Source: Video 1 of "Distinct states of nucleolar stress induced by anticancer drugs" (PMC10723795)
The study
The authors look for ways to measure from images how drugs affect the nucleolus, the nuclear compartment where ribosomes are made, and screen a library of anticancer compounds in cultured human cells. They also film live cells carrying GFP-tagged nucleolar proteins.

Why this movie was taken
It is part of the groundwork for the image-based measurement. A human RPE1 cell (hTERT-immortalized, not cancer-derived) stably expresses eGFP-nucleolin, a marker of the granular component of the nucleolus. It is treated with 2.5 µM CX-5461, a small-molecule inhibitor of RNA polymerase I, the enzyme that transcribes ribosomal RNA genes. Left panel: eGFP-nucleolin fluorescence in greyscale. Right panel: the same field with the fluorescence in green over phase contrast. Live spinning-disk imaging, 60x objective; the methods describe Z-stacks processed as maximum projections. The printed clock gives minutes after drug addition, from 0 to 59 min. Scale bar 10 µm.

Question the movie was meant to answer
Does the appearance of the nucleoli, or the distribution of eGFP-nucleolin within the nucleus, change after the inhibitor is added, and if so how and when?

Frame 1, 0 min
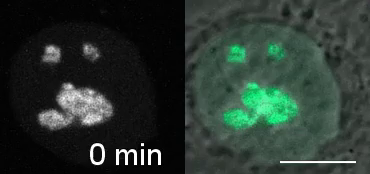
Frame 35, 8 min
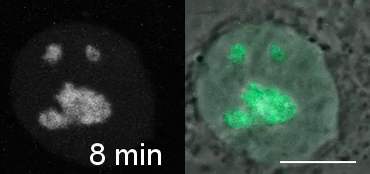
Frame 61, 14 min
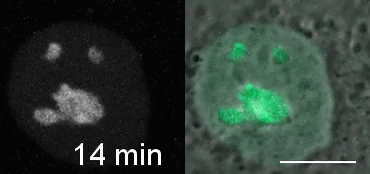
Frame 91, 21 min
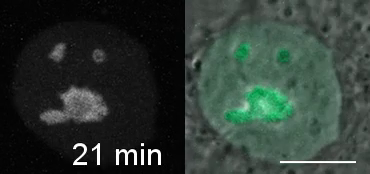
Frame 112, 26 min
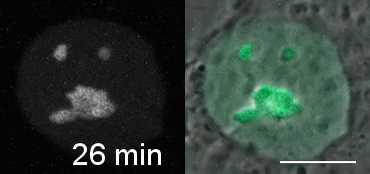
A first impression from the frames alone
Nucleoli answer the drug in two steps: nucleolin leaves first, then the bodies shrink and round without breaking up. Seen: nucleolar eGFP-nucleolin dims mostly before about 18 min while the nucleoplasmic haze brightens. Most loss of area and lobes comes afterwards, at nearly constant nucleolar brightness. Every nucleolus stays one coherent, nucleolin-rich body to 59 min; none unravels or fragments. Known: nucleolin binds nascent pre-rRNA, and CX-5461 blocks Pol I loading or release. Inference: protein retention and condensate shape may depend on different things, retention on nascent transcript and shape on slower loss of granular material or rDNA attachments. An image score based on nucleolin release would then respond earlier than one based on roundness.

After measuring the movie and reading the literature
Nucleolin leaves before nucleoli shrink, in one cell
In the one treated cell filmed with labelled nucleolin, the protein's enrichment in all three nucleoli nearly halves in about 15 minutes and then roughly holds while the nucleoli keep shrinking, but two other treated cells with different labels began shrinking at once.

The claim is that blocking RNA polymerase I makes nucleolin leave first and the nucleolus contract later. It rests on one cell. No vehicle film, second nucleolin cell under CX-5461, or early RNA label was available, and two other CX-5461 films count against the delay in shrinkage.

Within this cell the order is clear. All three nucleoli dim to a minimum at 19-24 min, with half the fall by 8-14 min, while the nucleoplasm brightens. Area reaches half its loss only at 25-29 min, at any of three thresholds. The nucleolus/nucleoplasm ratio falls by 40-46% by 14-18 min in all three and then roughly holds, whichever background is used. The lag remains 14-21 min when area is converted to a volume proxy. Focus is steady, and bleaching cannot raise the nucleoplasm while lowering the nucleoli.

The wording needs trimming. Area falls continuously after 6 min, so there is no switch. Brightness partly recovers, and about a third of the signal loss comes after 20 min, mixed with probable bleaching. Late rounding can be judged only in the large nucleolus.

Other films narrow it further. With NPM1 labelled, area falls and the ratio rises from the first minutes. In the UBF film the phase-dark body also shrinks at once. Both round late, so late rounding is seen in 2 of 2 and delayed shrinkage in 0 of 2. One piece separates in the NPM1 film. Under flavopiridol the nucleolin ratio barely moves by 14-18 min, then falls while the area grows.

A reasonable reading is that loss of nascent transcript removes nucleolin's binding sites quickly and material drains more slowly. Nucleolin exchanges in seconds (Fig 1C), which favours a binding change. No RNA was imaged, and the paper's 5-EU assay was done after 10 h of drug, so the cause is untested.

The paper plots the early nucleolin release for ten cells and describes shrinking and rounding, but I found no area or shape curve. PMC9385865 already reports CX-5461 shrinkage appearing at 15-20 min in live HeLa cells, and PMC11089468 separates protein exchange from shape control. What is left is a modest new case: both measured in the same three nucleoli. Measuring area and ratio together in the authors' ten cells, with vehicle cells and 5-EU at 5-40 min, would decide whether it is general.

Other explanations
1. The area delay is particular to this cell or label. For: 0 of 2 other CX-5461 movies show it. Against: published HeLa cells show size change only after 15-20 min. Likelihood 0.45.
2. Photobleaching. For: summed nuclear signal falls 34%. Against: nucleoplasm rises as nucleoli dim and the ratio nearly halves; in Video 3 (different imaging settings) the nucleolin ratio falls only about 3% by 14-18 min. Main cause of early dimming 0.03; contributor to late loss 0.6.
3. Maximum projection: a body thinning along the axis could dim before it looks smaller, and the later rise may be compaction. Not testable without z-stacks. Against: nucleoplasm gain needs real release. Sets part of the lag 0.25.
4. One continuous process read unequally by ratio and area. For: no break in area after 6 min. Against: a volume proxy still lags by 14-21 min. Whole lag 0.1.
5. Imaging stress or drift without drug. No vehicle film. Against: control HeLa nucleoli kept their shape for 1 h (PMC9385865); steady focus. Likelihood 0.05.

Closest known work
PMC9385865 (opened) is nearest: CX-5461, live HeLa, nucleoli smaller and rounder from 15-20 min, no fragmentation in fixed cells, controls stable for 1 h. Same: late size change and coherent bodies. Differs: chromatin label, 1 µM, no nucleolin release. With Fig 1A of the source paper it nearly gives the order. Left as new: the two measured in the same nucleoli, and the near-plateau of the nucleolin ratio during shrinkage, in one cell.
PMC5708645 (passages): actinomycin D in 4D; nucleoli become spherical and lose half their volume; no nucleolin release curve found.
PMC13743745 (passages; later than the source paper): circularity rises as nascent rRNA falls, nucleolin drops in nucleoli; no early ordering found.
PMC11089468 (passages): RNA flux governs nucleolar shape while NPM1 mixes in under a minute; already supplies the idea that protein exchange and shape are controlled differently.
PMC10513380: abstract only; transcription needed for nucleolar structure.

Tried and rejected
First fixed-threshold segmentation dropped or merged a small body in some frames; replaced by per-body outlines at three thresholds. Phase-dark area in the main movie is noisy and contaminated by the green overlay; its half-loss near 26 min agrees with fluorescence but is not relied on. The Video 6 phase area is noisy for the same reason. Late Video 6 brightness (saturated after about 80 min) and late Video 3 areas (outline leaks after about 165 min) were not used. A strict two-phase switch, constant later brightness, bleaching as the cause of early dimming, and pure area-versus-volume geometry were each rejected.

